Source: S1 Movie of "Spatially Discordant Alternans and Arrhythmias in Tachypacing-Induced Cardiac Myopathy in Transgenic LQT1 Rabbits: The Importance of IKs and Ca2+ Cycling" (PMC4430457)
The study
The authors pace rabbit hearts rapidly for three weeks to induce heart failure, in transgenic long QT type 1 (LQT1) rabbits, which lack the slow potassium current IKs, and in littermate controls. They then study rhythm disturbances, including by optical mapping of isolated, perfused hearts.

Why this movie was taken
It shows one tachypaced LQT1 heart without ryanodine, electrically stimulated at progressively shorter cycle lengths; the cycle length here is not stated. Blebbistatin reduces motion. Top left, Vm (green): voltage dye PGH1. Top right, Ca (magenta): calcium dye Rhod-2. Bottom: maps calculated from each signal by comparing one pacing cycle with the next. Brighter means a larger difference between successive beats (alternans); dark means little or no difference. Dark nodal lines mark where the phase of alternation switches. Recording was at 1000 frames per second over a 2 x 2 cm field; playback speed, clock and scale bar are not given.

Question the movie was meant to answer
How do the voltage and calcium nodal-line patterns behave over successive beats, and how do they compare with each other?

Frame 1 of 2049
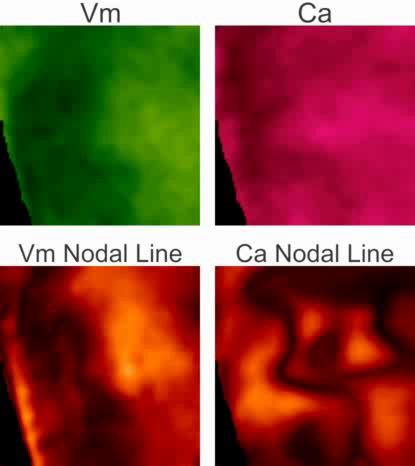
Ventricular muscle is beating under electrical pacing, and its calcium handling already alternates unevenly across the tissue. In each myocyte, the action potential opens L-type calcium channels, and their calcium triggers ryanodine receptors to release the sarcoplasmic store. SERCA then refills the store while the sodium-calcium exchanger exports calcium and carries depolarizing current, so voltage and calcium drive each other. These cells lack IKs and must repolarize largely through IKr and other potassium currents, and three weeks of tachypacing has probably slowed their calcium reuptake too. In other hearts, pacing faster than release and reuptake can recover makes large and small beats alternate, and neighbouring regions can alternate in opposite phase.

Here, the calcium map shows several strongly alternating islands separated by a narrow, sharply curved dark band, as expected if the myocytes on either side alternate out of phase (spatial discordance). The voltage map is simpler: one broad alternating region beside a diffuse weak zone, whose boundaries do not match the calcium ones. The bright strip along the heart's edge may be residual motion. Voltage and calcium therefore seem partly uncoupled in their alternation. The maps show size rather than sign, so a dark area could also simply be tissue that barely alternates; later beats will show whether these boundaries hold or move.

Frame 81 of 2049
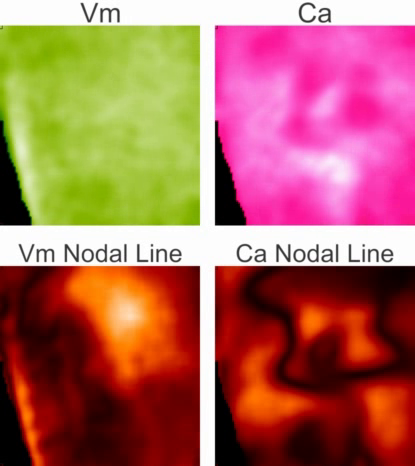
A paced action potential sweeps across the ventricle from the upper corner nearest the heart's edge, and calcium release follows it. Voltage rises first and calcium rises behind it, as expected when L-type current triggers ryanodine receptors. The wave advances above and below a central tongue of muscle toward the far side, which fires late, with the lower far corner last. That far side was still the least repolarized when this beat began, so incompletely recovered sodium channels probably slowed conduction there.

By the end, depolarization is fairly even but calcium release is not. Weak release marks islands inside the curved calcium nodal line, while myocytes just outside release strongly. These weak spots match strongly alternating islands, favouring out-of-phase alternation, though the next beat must show the reversal. The calcium line keeps its position and sharpens, while voltage alternans intensifies in one broad region without adopting that outline. Local store refilling or release recovery may therefore shape the calcium pattern more than voltage does.

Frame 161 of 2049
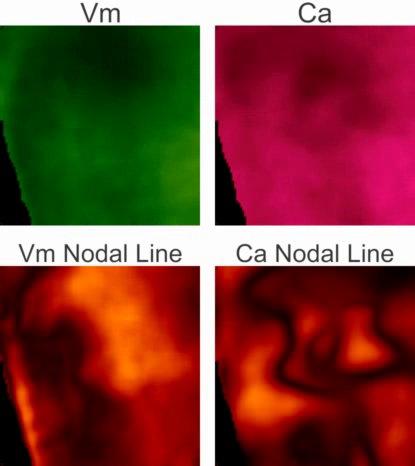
The ventricle is repolarizing, and its myocytes are clearing calcium more slowly than they recover voltage. Voltage falls first in the upper muscle, while the far side, which fired late, is still partly depolarized at the end. Recovery therefore largely follows activation order. Without IKs, repolarization probably relies mainly on IKr and other potassium currents. Calcium lags: SERCA and sodium-calcium exchange have lowered it everywhere, but the lower and far-side muscle remains well above the weak-release islands.

The most repolarized patch overlaps the strongest voltage alternans and lies close to those islands. Weak release may be shortening the action potential here, through less inward exchange current, although early activation could also explain it; the next beat should separate these.

The main curved calcium line stays put, but alternans weakens in the lower far region and a crescent-shaped dark band sharpens inside the loop. Voltage alternans loses its peak yet keeps its broad shape, so calcium still has the finer pattern.

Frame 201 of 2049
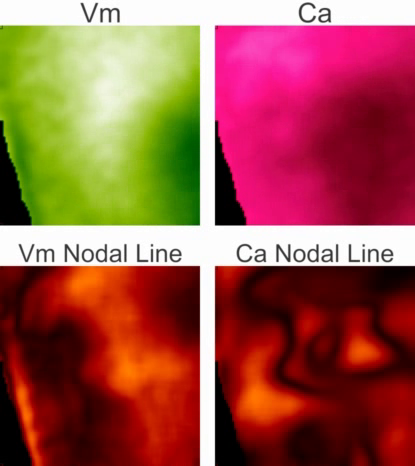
The next paced beat begins before the ventricle has fully reset. Muscle at the upper corner nearest the heart's edge depolarizes while the far side is still finishing repolarization and calcium remains raised in the lower and far-side muscle. The wave then sweeps across as a smoother curved front, without last beat's lagging central tongue, and the mid-far side is the last to fire.

The upper-central myocytes that repolarized most now reach the strongest depolarization, overlapping the strong voltage alternans. Their longer rest probably let more sodium and calcium channels recover, giving a larger action potential.

Calcium release again trails voltage: it is strong near the wave's origin, while central and far-side calcium is still low although much of that muscle has depolarized. The weak-release islands therefore cannot yet be judged for reversal.

The main calcium nodal line barely moves. Voltage alternans weakens in the upper-central band and the far upper corner, so the voltage pattern is shifting more than calcium's over this interval.

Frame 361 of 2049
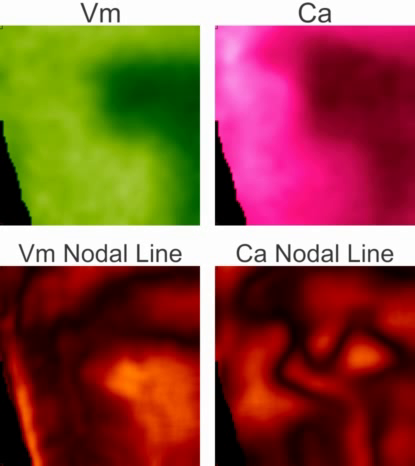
The central weak-release islands reverse on this beat. They now release calcium strongly while muscle outside the curved nodal line releases less, which supports spatially discordant alternans. A small patch inside the loop does the opposite: it released strongly on the last beat and is now weaker than the islands around it, matching the separate inner boundary there.

Muscle near the heart's edge repolarizes first, and the central-to-far muscle last. The large calcium release probably prolongs depolarization there through sodium-calcium exchange, although later activation also contributes. When the next wave starts at the upper corner nearest the heart's edge, it runs along the top and through the lower muscle but lags in an upper-central-to-far notch. The lagging tongue seen two beats ago thus returns in a similar place, suggesting conduction alternates too, probably because sodium channels there have recovered less.

Voltage alternans now breaks up, as dark bands form across the upper ventricle and leave the strongest alternation in the mid-to-lower far side. The outer calcium line largely holds, but the inner ring opens upward into a V, so calcium boundaries are not fixed either.

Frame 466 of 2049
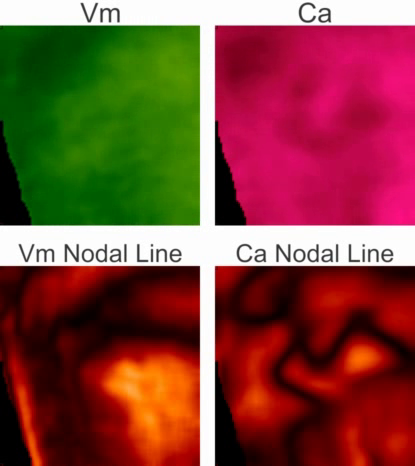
The central islands swing back to weak calcium release, completing a weak-strong-weak sequence that strengthens the case for spatially discordant alternans. Once the lagging upper-central notch fires, muscle around the loop releases strongly, leaving a C-shaped band and a small far patch low. The patch between them, weaker last beat, is now the strongest, so it alternates opposite to its immediate neighbours.

Voltage stays much smoother across these boundaries. Gap-junction current probably averages voltage between myocytes, whereas store load and release recovery remain local. Repolarization starts in the upper corner nearest the heart's edge and ends on the far side, without tracing the islands, but late firing hides how short the far action potentials were. Far-central muscle stays depolarized for about 90 frames, against about 120 on its strong-release beat. The shortening spreads well beyond the islands, including the strongly releasing patch, so shorter rest before firing (about 47 frames against 63) probably contributes alongside weak release.

Voltage alternans intensifies in the mid-to-lower far ventricle beneath a persistent dark band. The calcium loop keeps its sharp bends, but its inner patch dims and a dark branch sharpens toward the lower ventricle, so both patterns evolve yet still differ.

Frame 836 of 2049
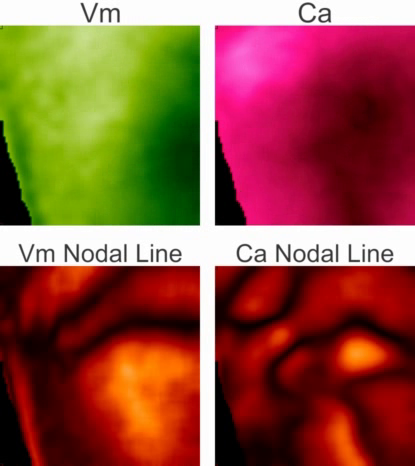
Calcium alternans is reorganizing while conduction keeps a two-beat rhythm. The first beat of this interval crossed smoothly and the central islands released strongly. The second lagged in a far-side notch, now lower than before, and the upper-corner and central islands released weakly. The third wave again advances as a smoother front, and the upper-corner island already releases more strongly than at its last peak, though central reversal is not yet visible.

Some muscle has switched phase. Lower-central muscle first released strongly together with the lower far muscle; it now sides with the central islands and is weak when the lower far muscle is strong, so a nodal line curves between them. The calcium V flattens into an arch as the inner patch loses its distinct phase. Shifting store load or release recovery probably moves these borders.

Voltage alternans consolidates into one broad far-side region under a sharper arch, which partly overlaps the upper calcium line. Upper-far muscle above it has also switched: its action potentials were short on the smooth beat and long on the notch beat, opposite to muscle below. Below the arch, voltage alternation continues uninterrupted across the lower calcium line, so neighbouring myocytes share similar voltage alternation while calcium alternates oppositely.

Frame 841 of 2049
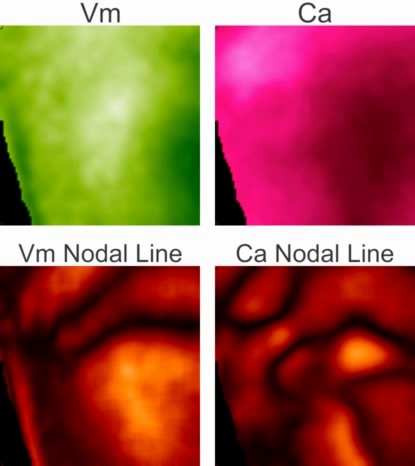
The paced wave is now recruiting the far-side ventricle, and calcium release is only starting to follow. The front crosses most of the remaining muscle without the deep notch of the last beat, leaving a mid-far strip least depolarized. This strengthens the case for a two-beat conduction rhythm. Behind the front, central myocytes reach the strongest depolarization, just beneath the voltage arch and partly within the strongly alternating region. They probably recovered more sodium and calcium channels beforehand.

Calcium spreads outward from the upper corner and lower near-side muscle. The far-central island was the distinct low point and now blends into a broader low zone, so its release may be starting. That is too early to count as its reversal, because low calcium here still partly reflects late activation.

Both nodal patterns hold still while the wave passes, as expected if they reflect differences between whole beats rather than the wavefront itself. The calcium borders therefore remain more intricate than the voltage arch.

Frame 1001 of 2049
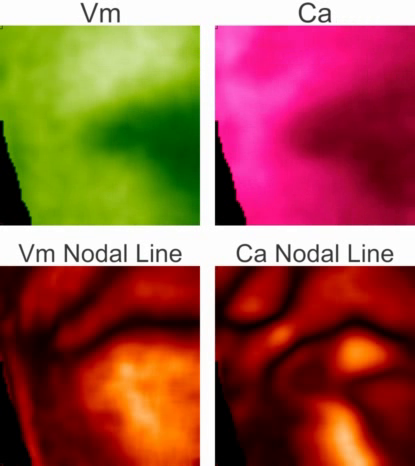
The central islands now complete their reversal: the far-central island and lower-central strip release calcium strongly, while the lower far muscle, strong last beat, releases weakly. This confirms that the lower calcium nodal line separates opposite phases.

Repolarization then begins in the upper and near-edge muscle and ends beneath the voltage arch. Strong release probably prolongs the action potential in the central islands through sodium-calcium exchange. The weak-release lower far muscle also stays depolarized late, although it fired much earlier in this beat than in the last: its action potential lasts about 113 frames, against about 80 when it released strongly. Late activation therefore cannot explain it. Gap-junction current from the central muscle may hold its voltage up, and small release may leave L-type channels less inactivated by calcium.

The next wave starts before this muscle has fully recovered and again lags in a deep far-side notch just beneath the arch. Incomplete sodium-channel recovery probably slows it, sustaining the two-beat conduction rhythm.

Voltage alternans intensifies within a nearly fixed outline. Calcium alternans strengthens in the lower-central strip as the inward hook of its nodal line fades, leaving a simpler pattern that shares the arch but keeps its own lower boundary.

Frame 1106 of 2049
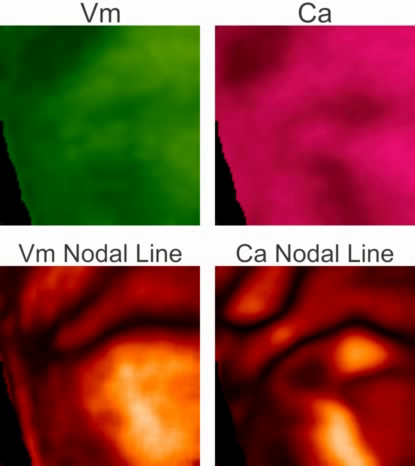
The central myocytes return to weak calcium release, so the two-beat alternation continues in the same places. After the deep notch fires, the upper-corner island, far-central island and lower-central strip all release less calcium than their surroundings, while the lower far muscle releases strongly. The upper-corner and central islands therefore share one phase, separated by muscle in the opposite phase. Weak sites also stay lowest as calcium declines, consistent with smaller release rather than just late activation.

Repolarization now reverses part of its order. Upper-far muscle above the voltage arch stays depolarized longer, while lower-central muscle below it recovers earlier, supporting the arch as a true phase boundary. Upper-corner and lower-central myocytes pair small release with shorter action potentials, as less exchanger current would predict. The lower far muscle does the reverse: it is still depolarized mainly because it fired late, and despite strong release its action potential is shorter than last beat (about 87 frames against 113). Calcium and voltage thus alternate oppositely there, which in other rabbit hearts has been attributed to large release inactivating L-type current more than it drives the exchanger (PMC6933003); coupling to neighbours could also do it.

Both nodal patterns barely move. The calcium lines still enclose smaller islands within a smoother, broader region of voltage alternans.

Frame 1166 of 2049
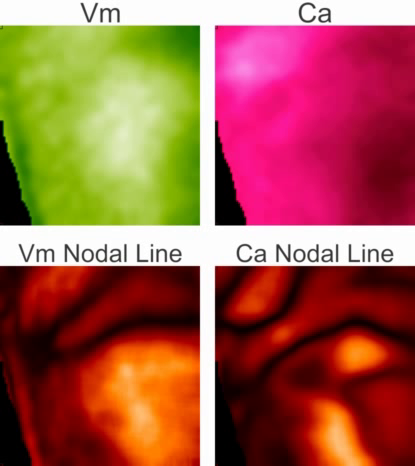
The central ventricle now recovers well before its next stimulus, which helps explain why every other wave travels smoothly. This muscle fired late in the deep notch, yet it becomes the most fully repolarized, while the upper far corner above the voltage arch recovers last. Late firing alone would delay recovery, so these action potentials must have been short, probably from brief diastolic rest beforehand and weak calcium release.

The new wave starts at the upper corner nearest the heart's edge, runs down the near side and crosses the centre without the notch. The upper far corner, which recovered last, has still not fired as the front crosses the centre, so a smaller delay falls there instead. Central myocytes reach the strongest depolarization, probably because longer rest restored their sodium and calcium channels.

The upper-corner island switches from weak to strong calcium release. The far-central island is starting to rise, but the lower far muscle has only just been activated, so its low calcium does not yet prove reversal.

Voltage alternans loses some of its peak, but both sets of nodal lines hold their positions, and the calcium pattern stays the more finely divided.

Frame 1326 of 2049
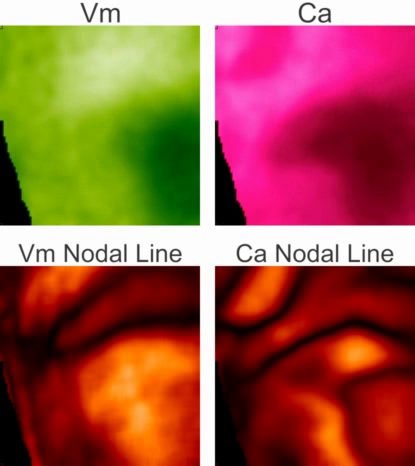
The central ventricle completes the reversal left open in the last note: the far-central island and lower-central strip release calcium strongly, while the lower far muscle releases less. Repolarization order flips too. Muscle below the arch stays depolarized longest, while upper-far muscle above it, last to recover on the previous beat, is now the most repolarized. This is strong evidence that the shared arch separates opposite phases of both voltage and calcium alternans.

The next wave enters along the near edge and depolarizes the rested upper muscle most strongly, but lags in the far-side notch where recovery was late. Sodium channels there have probably recovered less. Low calcium extends under the arch beyond the voltage notch into muscle already depolarizing, suggesting delayed or weak release there.

Voltage nodal lines hold. Calcium alternans weakens in the lower-central strip and strengthens slightly in the lower far muscle, as the line between them sharpens. Voltage alternates continuously across that line, so calcium phase there is probably set locally.

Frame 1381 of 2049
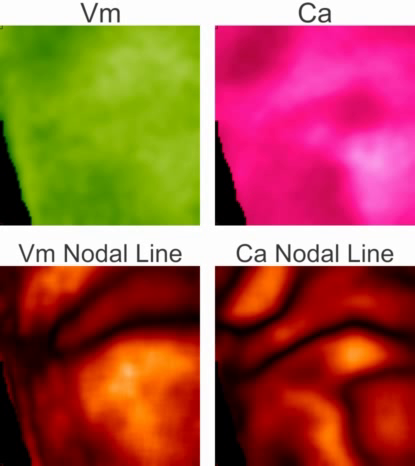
The central ventricle swings back to weak calcium release, so alternation continues with the phase reversing across the same boundaries. After the delayed wave crosses the notch and reaches the lower far corner last, most of the low-calcium zone beneath the arch fills in, so much of it reflected delay. A compact far-central island stays low while later-firing muscle around it rises, which identifies truly weak release there.

The lower far muscle fires last yet releases strongly, beside a weak lower-central strip. Because the island and the lower far muscle both fired late but released oppositely, activation delay alone cannot set calcium phase; local store load or ryanodine-receptor recovery probably does.

Repolarization starts in the upper-corner island and lower-central strip, both weak releasers, consistent with less inward exchanger current. The far-central island fired later and is still depolarized, so its action potential duration cannot be judged yet. Both nodal patterns essentially stay put, with calcium still more finely divided.

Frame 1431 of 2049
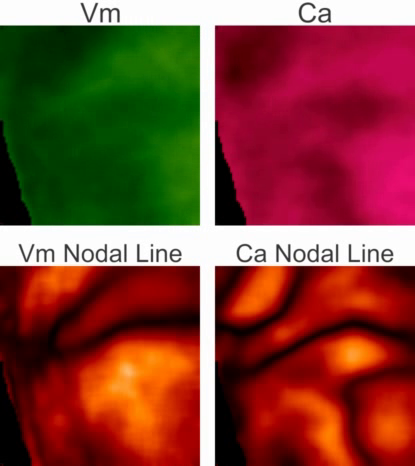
The ventricle repolarizes in an order that combines activation time with local action potential duration. Voltage falls first in the upper-corner island and the near-edge and lower-central muscle. A band just beneath the arch then recovers ahead of the muscle on either side, leaving the upper far corner and lower far edge depolarized longest.

That band overlaps the far-central weak-release island, which fired late but kept its action potential short, about 80 frames against 117 on the strong-release beat before. Its small calcium transient probably supports less inward exchanger current, and shorter rest before firing may add to the effect. The lower far muscle shows that release size does not set duration everywhere: it released strongly, yet its action potential is also short, about 78 frames against 121 when it released weakly. It remains depolarized now because it fired last, while its calcium is still high.

Calcium declines more slowly than voltage, and the low zone around the island widens as clearance proceeds. Voltage nodal lines do not move. Calcium alternans strengthens modestly in the lower far and upper-far muscle within unchanged borders, so its amplitude shifts without moving the phase boundaries.

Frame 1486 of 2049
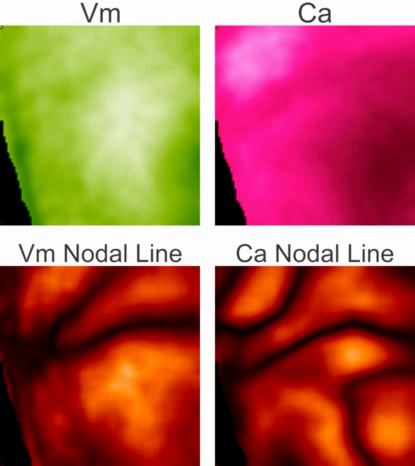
The central-to-far ventricle finishes recovering before the wave arrives, so this beat again conducts smoothly. Muscle beneath the voltage arch becomes the most repolarized while the upper corner nearest the heart's edge is already firing. The wave then crosses as a rounded, unbroken front without the notch, reaching the lower far edge last. Central myocytes depolarize most strongly, within the region of strongest voltage alternans, so longer rest probably restored their sodium and calcium channels and the alternation includes action potential size as well as duration.

The upper-corner island switches to strong calcium release. The far-central island and lower-central strip start from the lowest calcium but are now rising, while the lower far muscle, highest before, has become lowest. That fits the coming reversal, although late activation still contributes there.

Voltage alternans strengthens above the arch and calcium alternans in the lower far muscle, yet neither set of nodal lines moves. Local alternation can therefore grow on this timescale without shifting the phase boundaries.

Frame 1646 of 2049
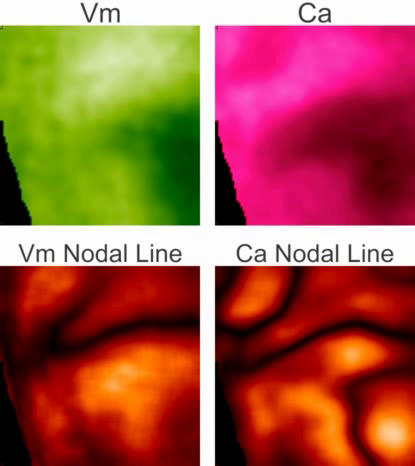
The central ventricle completes the predicted reversal: the far-central island and lower-central strip release calcium strongly, while the lower far muscle releases less. All the muscle beneath the arch nevertheless repolarizes late, including this weak releaser, so voltage again alternates together across the lower calcium line. The lower far action potential lasts about 116 frames, against about 78 on its last strong-release beat, although it fired earlier this time. Gap-junction current from strongly releasing neighbours, or weaker calcium-dependent inactivation of L-type channels, probably holds its potential up.

Muscle above the arch recovers furthest and clears calcium lowest, then fires most strongly as the next wave enters from the near edge. Below the arch, where recovery was incomplete, the wave lags in the far-side notch, so the two-beat conduction rhythm persists. The upper-corner island is now weaker than its surroundings, but low calcium under the arch still partly reflects delay.

Voltage alternans above the arch fades, so the growth I noted there was not sustained. Calcium alternans intensifies in the lower far muscle and spreads nearward in the lower-central strip. The main nodal lines stay fixed, with local amplitudes rising and falling around them.

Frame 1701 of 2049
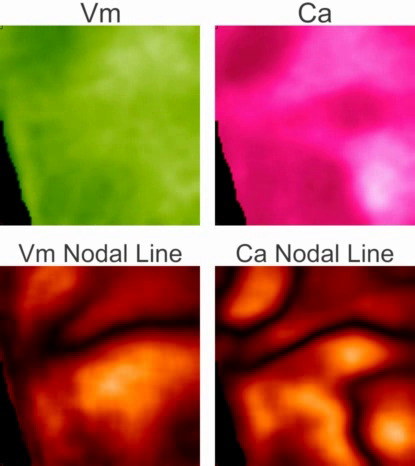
The central ventricle returns to weak calcium release, keeping the two-beat rhythm. The delayed wave fills the far-side notch from above and from the near side, and the lower far corner fires last. Calcium follows, shrinking the low zone beneath the arch to a compact far-central island that stays low while later-firing muscle below it overtakes it. The lower far muscle starts lowest and ends highest, while the adjacent lower-central strip declines. Its weaker previous release and the long interval between its activations, about 177 frames against about 140 on the beat before, probably let its stores and ryanodine receptors recover more fully.

Repolarization again begins in the weak-release upper-corner island and lower-central muscle, while upper-far muscle above the arch stays most depolarized.

Calcium alternans fades above the arch and eases in the lower far muscle, but its lines hold. Voltage alternans weakens toward the lower far corner, close to strong calcium alternans. The two have tended to vary inversely there, so local calcium release may oppose the voltage alternation imposed by neighbouring muscle and partly cancel it.

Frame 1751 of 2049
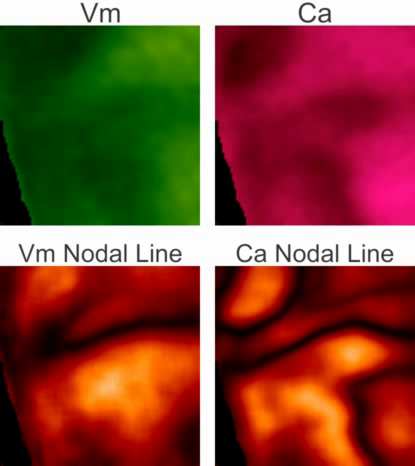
The ventricle repolarizes in the same order as in the last comparable weak-release beat. Voltage falls first in the upper-corner island, then in the near-edge and lower-central muscle. The late-firing band beneath the arch follows, leaving the upper far corner and lower far edge depolarized. Calcium falls more slowly and stays highest in the lower far muscle. The repeat supports an association of small calcium transients with short action potentials in the islands and lower-central strip, probably through less exchanger current. The lower far edge breaks that rule: it is depolarized late because it fired last, while its action potential is again short, about 86 frames against 116 on the previous beat, despite strong release.

Calcium alternans now reorganizes above the arch: a thin dark line emerges across the upper-far muscle, where alternation had just faded. Weakly alternating myocytes may switch phase easily if their store load or release recovery drifts, but the next beats must show opposite release across the line. Lower far calcium alternans also drops sharply despite strong release on this beat, so its two-beat difference is probably shrinking. Voltage alternans and its arch barely change, so the calcium pattern has again subdivided without voltage following.

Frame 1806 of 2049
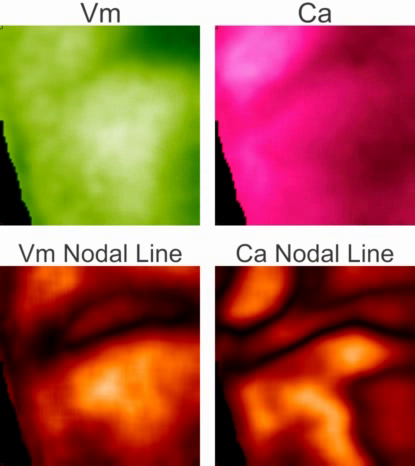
The upper-far ventricle now becomes the slow site on the beat that usually conducts smoothly through the centre, as it did more mildly two smooth beats ago. Muscle beneath the arch recovers most fully, whereas this corner stays partly depolarized as the wave enters from the near upper corner. The front then crosses the centre, where myocytes depolarize most strongly, but the upper far corner remains unfired after much of the lower far muscle has begun to depolarize. Its sodium channels probably had too little time to recover, so conduction delay may alternate between the two sides of the arch.

The upper-corner island switches to strong calcium release; central calcium is rising, but low far-side calcium still partly reflects late activation.

Voltage alternans weakens above the arch and a second dark band emerges there, near the new calcium line, so voltage now subdivides as well. Whether phase reverses across it is untested. Lower far calcium alternans fades further, while the established lines hold.

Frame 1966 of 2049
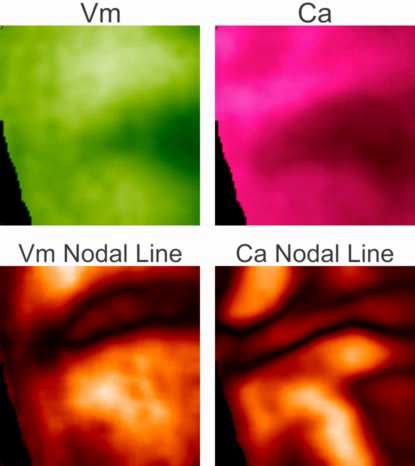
The central ventricle again completes its large-release beat: the far-central island and lower-central strip release calcium strongly, while the lower far muscle stays weaker. All the muscle beneath the arch then repolarizes late. Upper-far muscle, although it fired last, recovers furthest. Its action potential must have been short, probably because little diastolic rest preceded it.

That longer recovery lets the upper-far muscle fire promptly and strongly on the next wave, which now lags in the far-side notch below the arch. This supports conduction delay alternating between the two sides of the arch. Low calcium beneath the arch still largely reflects that delay.

Calcium alternans intensifies in the lower-central strip but fades on the map in the lower far muscle. Release there nevertheless still alternates: its peak is little more than half that of the strong beat before. Voltage alternans grows in the upper corner but weakens between its two dark bands. The second voltage and calcium lines persist close together, but opposite phase across them remains unproven; the established lines hold.

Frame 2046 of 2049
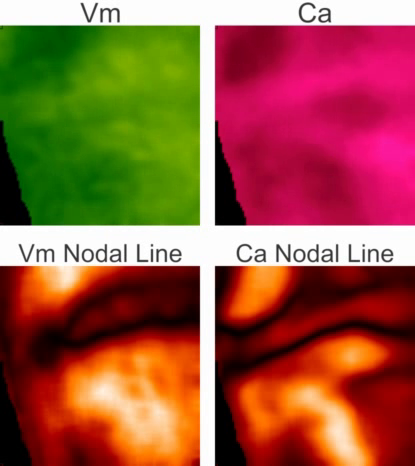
The central ventricle returns to weak calcium release, closing the movie on the same two-beat rhythm. The delayed wave fills the far-side notch, ending at the mid-far edge, and calcium rises around a far-central island that stays low. The lower far muscle releases strongly beside the weak lower-central strip, and its alternans signal recovers slightly.

The upper-corner island, near edge and lower-central muscle then repolarize first, while upper-far and far-edge muscle stays depolarized. Small transients probably supply less exchanger current in the first group, although late activation also delays recovery on the far side.

Voltage alternans strengthens in the lower-central-to-far muscle without moving its arch, and the calcium lines hold. Calcium thus remains divided into finer islands, probably through local store and release recovery, while coupling smooths voltage. Both patterns shifted over many beats, sharing the arch but not every boundary. Just above the arch, release rebounds on this last beat, but beyond the second upper line it falls further. That is the first sign of different timing across the line; a single beat-to-beat difference does not prove opposite phase.

